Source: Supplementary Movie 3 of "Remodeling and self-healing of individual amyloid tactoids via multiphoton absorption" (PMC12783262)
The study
No cells or animals are filmed. The authors make liquid-crystal droplets (tactoids) from shortened amyloid fibrils of the milk protein β-lactoglobulin in water at pH 2. They use a focused femtosecond infrared laser, absorbed by the fibrils through multiphoton absorption, to heat chosen volumes inside single droplets, and follow the internal structure.

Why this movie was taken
It examines a large exposed volume, about 50 µm in diameter and about 10 µm deep, in a cholesteric tactoid, where fibril orientation rotates periodically. Imaging is polarized light microscopy under a crossed polarizer, in greyscale, with no fluorescent marker described for this movie. Alternating light and dark bands report cholesteric order, one band being half a period of rotation; laser-disordered (isotropic) material looks dark. Single panel. Scale bar 7.5 µm. The printed clock runs from 00:00:00:00 to 00:00:10:11, probably 10 min 11 s, though its format is not explained; how clock zero relates to the laser exposure is not stated.

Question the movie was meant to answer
What happens over time to the exposed region and to the banded structure around it?

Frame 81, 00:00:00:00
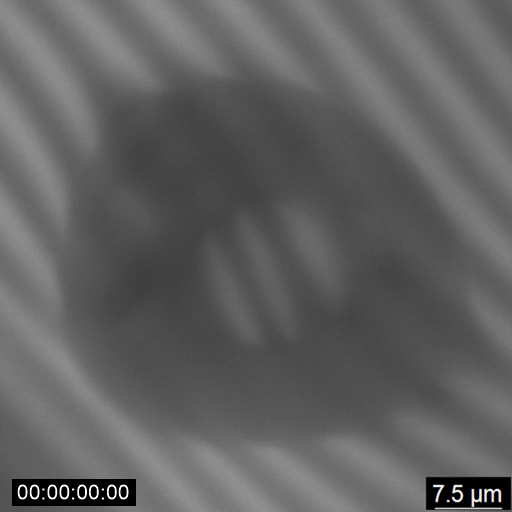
The system is a dense suspension of β-lactoglobulin amyloid fibrils: stiff, chiral protein rods, strongly positively charged at pH 2, so they repel one another and stay dispersed. Above a threshold concentration such rods generally align because parallel packing leaves each more room to move, and their chirality makes the alignment direction rotate steadily through the droplet. That rotation gives the light and dark bands. Fibrils absorb the femtosecond pulses and heat locally, so the experiment asks whether fibrils disordered in a large volume can regain alignment and twist, and whether the surrounding cholesteric guides them.

At clock zero the fibrils in a roughly rounded region, 40–45 µm across, have largely lost their banded order and look dark, so exposure has probably already happened. Around it the cholesteric persists: some bands stop at the boundary, while others bend along its flanks, suggesting that the director field is distorted to accommodate the disordered core. Inside, an island of three short bands, tilted about 10–15° more steeply than its surroundings, shows that some fibrils are already twisted in register. The authors' caption says a cholesteric region forms inside the exposed isotropic volume at 142 s; if this island is that region, it formed before this first image, and one frame alone cannot exclude survivors of the heating or order at another depth. Darkness is also ambiguous: in the same kind of fibril it can mean isotropic order, or fibrils or helix axes pointing along the view (PMC7493995).

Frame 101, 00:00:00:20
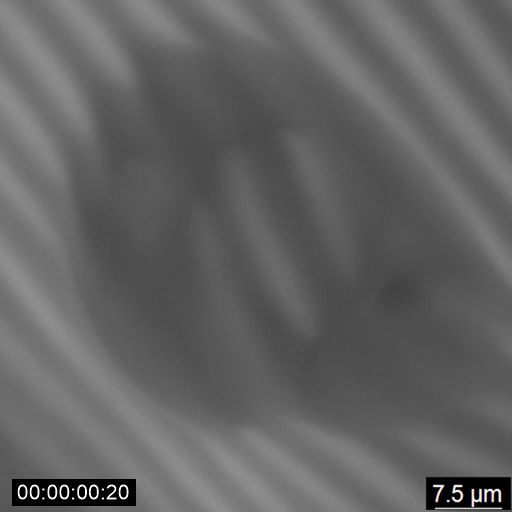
Disordered pockets inside the core are shrinking while the island of twisted fibrils grows along its existing bands. Between the first two images the island's layout changes abruptly and the core edge retreats by about 2 µm at its upper side, so disordering was perhaps still finishing, or images are missing there. Two darker pockets then stand out by the near flank, the upper one roughly oval and 9 µm long. It narrows to a sliver and is gone by about clock 08, as expected if fibrils regain alignment from the pocket's edge inward. By the far flank another dark pocket instead enlarges to about 4 µm across, so disordered material is being redistributed as well as lost.

The same three island bands remain, but the middle and far-side ones reach 6–8 µm nearer the upper boundary and their spacing widens from 5–6 to 7–8 µm, close to that of the far-flank cholesteric. This looks like one tilted domain enlarging in weakly ordered material. The near-side band dims, then reappears as a faint streak approaching the lower boundary, so growth is not uniform and some of it may be order shifting through depth. Heat should leave a volume this size within milliseconds to tens of milliseconds, so slow fibril rearrangement probably limits recovery. Most of the core is still dark, without a clear inward front.

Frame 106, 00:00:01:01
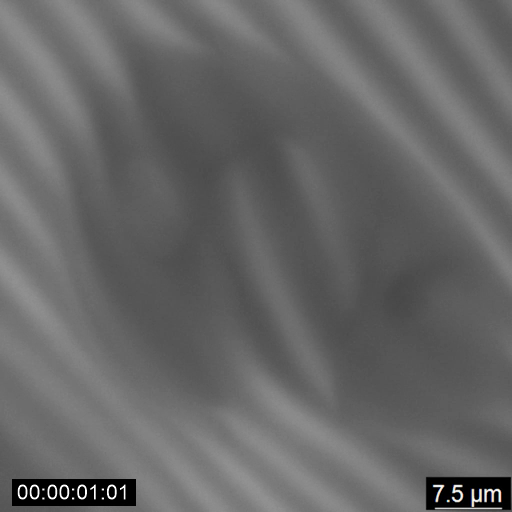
The surrounding cholesteric has begun to join up with the island. At the core's lower edge, the fading near-side band has bent into line with an outer band and now forms one continuous, brighter curve, while its upper part has almost disappeared. The middle and far-side bands lengthen toward the same edge, the middle one by about 7 µm, but draw back slightly at their upper ends, so the fibrils are partly reorganising existing order, not simply adding to it; the earlier reach toward the upper boundary did not persist.

The curved join suggests that the outer order sets the twist phase and direction that island fibrils adopt, probably by small local rotations that relieve elastic mismatch. Bands on the near flank also reach a little farther inward. Most of the change falls between clock 23 and 01:00, which are neighbouring images: the last field rolls over after 23, so it counts video frames, and the clock gives playback time, not the real rate. The change is larger than in most neighbouring steps, as if a strained arrangement gave way, but a missed interval would look the same. Most of the core remains dark, including the pocket by the far flank, and realignment at another depth could contribute.

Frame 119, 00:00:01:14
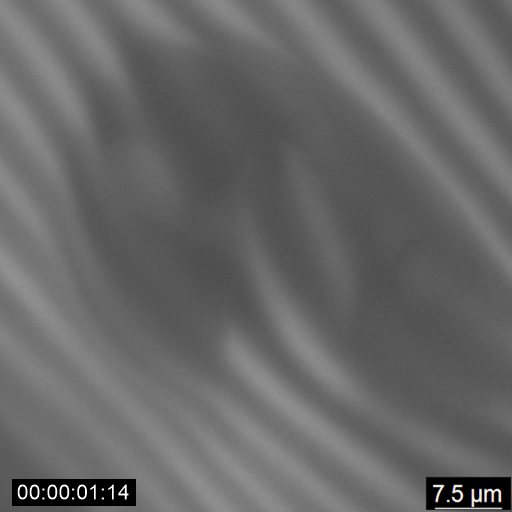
The surrounding cholesteric captures a second island band. Fibrils in the lower part of the middle band turn progressively toward the outer orientation, so the once nearly straight band bows and, by the end of the interval, runs without a break into an outer band beyond the core's lower edge. Its upper end dims and shortens at the same time. The near-side band went through a similar sequence: its steep upper remnant has now gone, leaving a brighter band with a blunt tip that has pushed about 2–3 µm farther into the core.

Joining therefore proceeds band by band, from the near side of the island inward, and the outer order is partly replacing the island's tilt. The blunt tip probably marks a dislocation-like defect where a twist layer ends; its advance would add a layer while relieving mismatch. The far-side band remains unjoined and dimmer.

Alignment is also returning away from the island. The dark pocket by the far flank fades out, the core brightens slightly, and very weak bands in roughly the outer orientation can now be made out between the island and the upper edge. Order is therefore appearing in the core's own weakly aligned material, although reordering at other depths could contribute.

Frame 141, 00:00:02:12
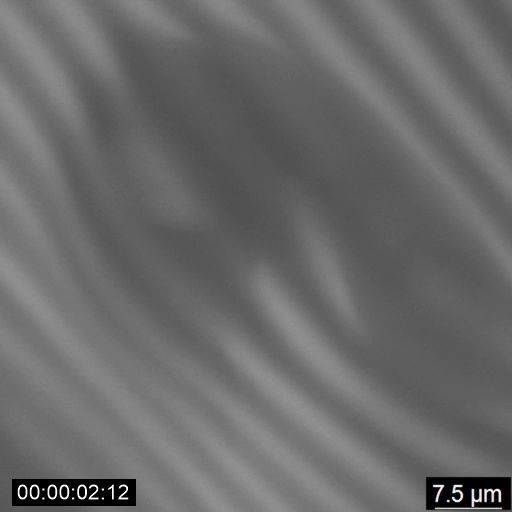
The surrounding cholesteric goes on replacing the island's tilt, and the defect-like band ending appears to pass one layer inward. The near-side band loses its blunt tip and now fades gradually toward the flank's curved bands, as if its twist layer is starting to reconnect there. The middle band's upper end withdraws by about 5 µm and becomes blunt while its joined lower part stays strong. Fibrils in the steep upper ends are probably rotating out of register, relieving bend and layer mismatch, though tilt or depth shifts would look similar.

The far-side band follows: its upper end shortens, while its lower end brightens, sharpens and extends about 5 µm toward the outer bands, still unjoined. By the near flank, a diffuse bright patch that was already present elongates into the core.

The rest of the core is no longer uniformly dark. It has regained roughly half of the brightness it lacked at the start, and weak bands in the outer orientation now run through the middle and upper core beside the island. Fibrils there are therefore regaining alignment and twist while the steep island still exists, so the island is probably not their only source of order.

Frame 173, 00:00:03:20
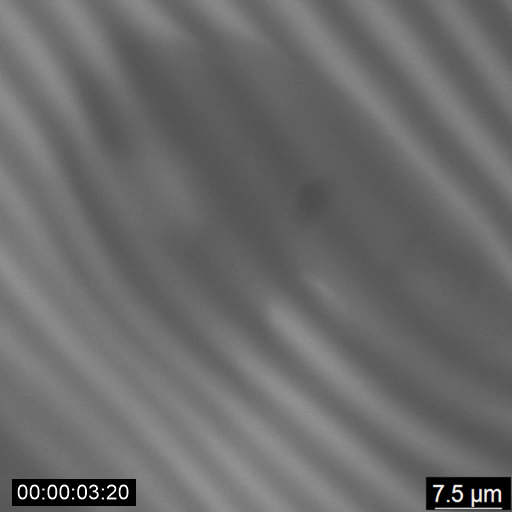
The island's own tilt is almost gone, and the weak bands following the outer order spread and strengthen across the core, most of all toward the lower part of the far flank, where their contrast more than doubles. The far-side band shrinks steadily from its steep upper end to a short streak lying closer to the outer orientation, beside a faint curved band leading toward the lower flank. The middle band's blunt end withdraws about 4 µm more, while its joined part stays bright. The diffuse patch near the near flank loses its sharp lower edge and blends into faint bands that continue down toward the island.

Fibrils are therefore probably recovering twist in register with their surroundings, while steep, mismatched alignment relaxes away. The weak contrast could mean partial alignment, or order through only part of the depth. Shrinking island bands therefore need not mean lost order.

A dark spot about 4 µm across appears early, above the far-side band's retreating end, and persists. It resembles the earlier pocket by the far flank in size, and in a companion movie an exposed isotropic region contracts into a compact dark droplet. A small disordered pocket gathering or coming into view is therefore the likeliest reading, though a defect or a particle is not excluded.

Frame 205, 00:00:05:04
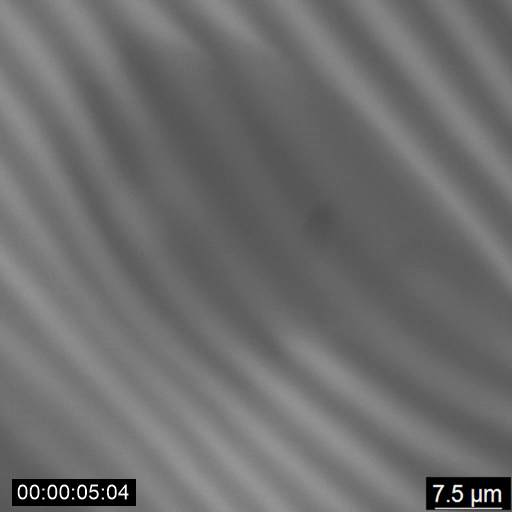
The core's fibrils are now following the twist of their surroundings almost throughout, as the last steep remnant of the island disappears. The far-side streak fades out by about clock 04:12, leaving the faint curved bands that bypass it. The middle band's blunt end withdraws another 3–4 µm toward the lower edge, while its joined part persists.

At the near flank, the diffuse patch resolves into narrow curved bands, and the dark gap beside it lengthens until it runs on as a dark band. Layers there have probably reconnected, turning poorly registered alignment into continuous twist. Faint bands now cross much of the core from upper to lower edge, but their low contrast still suggests weak or shallow order. Bands at the upper edge reach in only slightly.

The dark spot drifts about 3 µm toward the lower edge and becomes slightly smaller, while the outer bands barely move. A small disordered pocket pushed along as layers reconnect around it would do this; a mobile defect or a particle carried by local flow remains possible.

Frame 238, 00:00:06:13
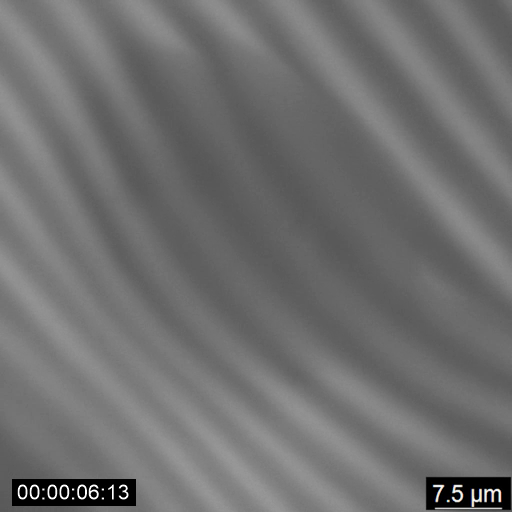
The core's fibrils are now sharpening the twist layers they regained, moving from establishing the surrounding orientation to smoothing out leftover mismatch. The faint bands across the core become more evenly spaced and easier to follow, and the kinked dark band by the near flank straightens into a smooth curve. The middle band's blunt end withdraws about 4 µm more and loses its sharp edge, so its layer now fades into the weak bands above it. Small rotations that bring neighbouring fibrils into register would probably explain all three.

The dark spot fades and shrinks almost in place, leaving at most a trace by the end. A small disordered pocket realigning fits this, and so does a relaxing defect, but a particle leaving focus remains possible.

Near the far flank, the bordering outer band broadens and brightens. Across a dark gap from it, a light patch that has sat there since the far-flank pocket faded brightens late into a short streak. It lies where one weak layer is kinked, so its upper and lower parts are probably not yet joined in register. Core contrast stays low, and the upper-edge bands still end abruptly, so recovery is incomplete.

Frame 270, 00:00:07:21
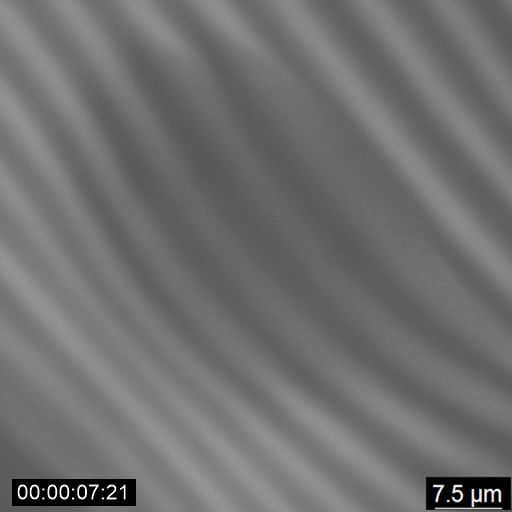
The core's fibrils are completing the last poorly resolved layer, on the far flank, and evening out the twist from edge to edge. The short bright streak there does not grow as a separate band. It first lengthens slightly, then blends by about clock 07:06 into a broad, weak layer that can be followed from the upper edge down along the flank. The dark gap beside it straightens and lengthens, separating this layer more cleanly from the outer band. The streak was therefore probably a local kink or partly registered patch within a forming layer, rather than an independent new one.

The middle band's formerly bright end fades further into the weak band above it, so brightness now falls off gradually. Change is slow and continuous, and the outer bands hardly move, as expected if most of the layer mismatch has been relieved and small rotations remain.

Contrast still drops sharply where the upper-edge bands enter the core, although faint continuations now extend beyond them. Connected layers have thus returned before full optical contrast, perhaps because alignment is incomplete through the depth.

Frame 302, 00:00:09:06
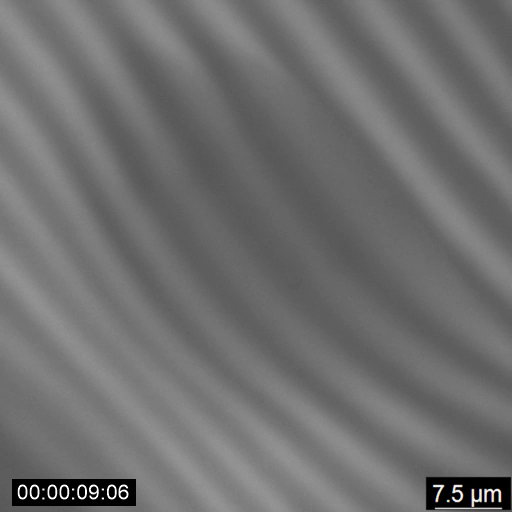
The core's fibrils are still smoothing their regained twist, but only slightly, so the structure now looks close to a settled arrangement. The layers keep their connections, and no band starts, ends or joins. Along the near flank, slight irregularities in the bands even out into smoother, more parallel curves. Two upper-edge bands blend a little more gradually into their weak continuations, their bright ends reaching perhaps 1 µm farther in. Small local rotations that lower bend and spacing mismatch would explain this without large-scale transport of fibrils.

Contrast in the middle of the core hardly rises, and the broad far-flank layer stays weak. The lateral pattern has therefore recovered well ahead of the optical signal. Fibrils may remain partly misaligned through the depth, or twist about an axis tilted relative to the view; lower local fibril concentration is another possibility. Brightness alone cannot separate these, so continuous bands do not prove full recovery.

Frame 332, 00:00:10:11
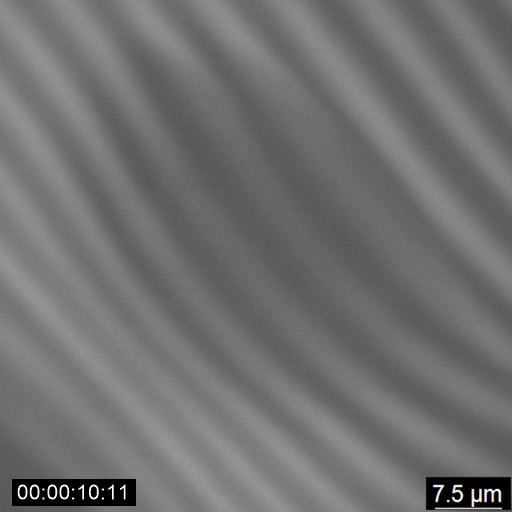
The core's fibrils are making only slight final adjustments, and the cholesteric ends the movie continuous but not fully restored optically. On the near flank, toward the upper edge, the bands become slightly clearer. They also move by about 0.4 µm, but bands in the middle of the core move with them and similar small back-and-forth shifts occurred before, so this is not good evidence for layers changing spacing. The layers keep their course and connections, and no band starts, ends or joins. Band contrast mid-core has reached about 40% of that in the strong outer bands beyond the far flank, and the broad far-flank layer persists.

Across the movie, the outer order did not invade as a sharp front. Dark pockets shrank or faded, weak bands in the outer orientation appeared beside the island, and the steep island vanished as its bands joined the surroundings. The surrounding cholesteric therefore probably acted as a template for twist phase and direction. Stiff, crowded fibrils plausibly make the last relaxation slow. The authors' caption says the region recovers its original cholesteric phase; without a pre-exposure view or depth information, these frames show recovered layering but cannot confirm complete recovery, since the core may remain partly disordered, tilted or less concentrated.

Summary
Stiff, chiral β-lactoglobulin fibrils align by crowding and twist into a cholesteric, whose half-turns appear as bands. At clock 00:00 the fibrils in a core 40–45 µm across have lost most of that order, apart from an island of three steeper bands. Darker pockets by the near flank close by about 00:08, and by 00:20 the island bands have lengthened and spread apart. Between 00:20 and 01:14 the near-side and then the middle band bend into line with outer bands below the core. Very weak bands in the outer orientation are detectable in the upper core by 01:14, through the middle by 02:12 and across most of the core by 03:20. The island's steep upper ends withdraw meanwhile, and the last steep remnant has gone by 05:04. Two dark spots about 4 µm across, one fading by 01:14 and one lasting from about 02:16 to 06:13, are probably small disordered pockets. From 06:13 to 10:11 the layers straighten and even out, with contrast rising slowly. Fibrils probably rotate locally to relieve bend and twist mismatch, with surrounding order as the template. The last clock field counts video frames at 24 per second, so the clock spans about ten seconds of playback and real rates remain unknown.

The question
The movie answers this largely. The exposed fibrils regain banded twist order: the core is mostly dark at 00:00, carries weak bands matching its surroundings by 02:12, and is crossed by continuous layers at 07:21 and 10:11. No sharp front of order sweeps inward, unlike in capillaries, where layers of such fibrils advance from the wall through dark material (PMC7493995). Island bands join the outer ones (01:14), and weak layers appear across the core beside the island. Surrounding bands that stopped at or bent around the core at 00:00 reconnect through it. The authors' caption describes a cholesteric region forming inside the isotropic volume at 142 s and eventual recovery of the original phase. The island may be that region, but it is present in the first image, so its birth is not shown. Recovery is incomplete optically: at 10:11 mid-core contrast is about 40% of that in the strong bands beyond the far flank. The pre-exposure structure, the depth profile and real elapsed time are not shown.

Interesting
1. The island's fibrils lose their own tilt instead of imposing it on the core. The larger outer cholesteric may set the twist direction because that lowers elastic energy, and weak bands in the outer orientation exist while the island is still steep. I am moderately sure; order at another depth could mimic this. Exposing regions of different sizes, and imaging in three dimensions from before the exposure, would test it.

2. Layers reconnect well before contrast returns, and the far-flank layer stays broad. Fibrils may be less concentrated there, which generally lengthens cholesteric pitch, or the twist axis may be tilted. The observation is firm, the cause uncertain. Quantitative birefringence through depth, fibril concentration mapping and longer recording would separate these.

3. Compact dark pockets recur: by the near flank early, by the far flank until 01:14, and near the retreating far-side band from about 02:16, where one drifts about 3 µm and then fades. Residual disordered material gathering and then realigning would explain all of them, and in companion Movie 2 an exposed isotropic region contracts into a compact dark droplet. My confidence is moderate; a defect or an out-of-focus particle could explain single cases. Rotating the polarizers, refocusing and repeating exposures would test this.

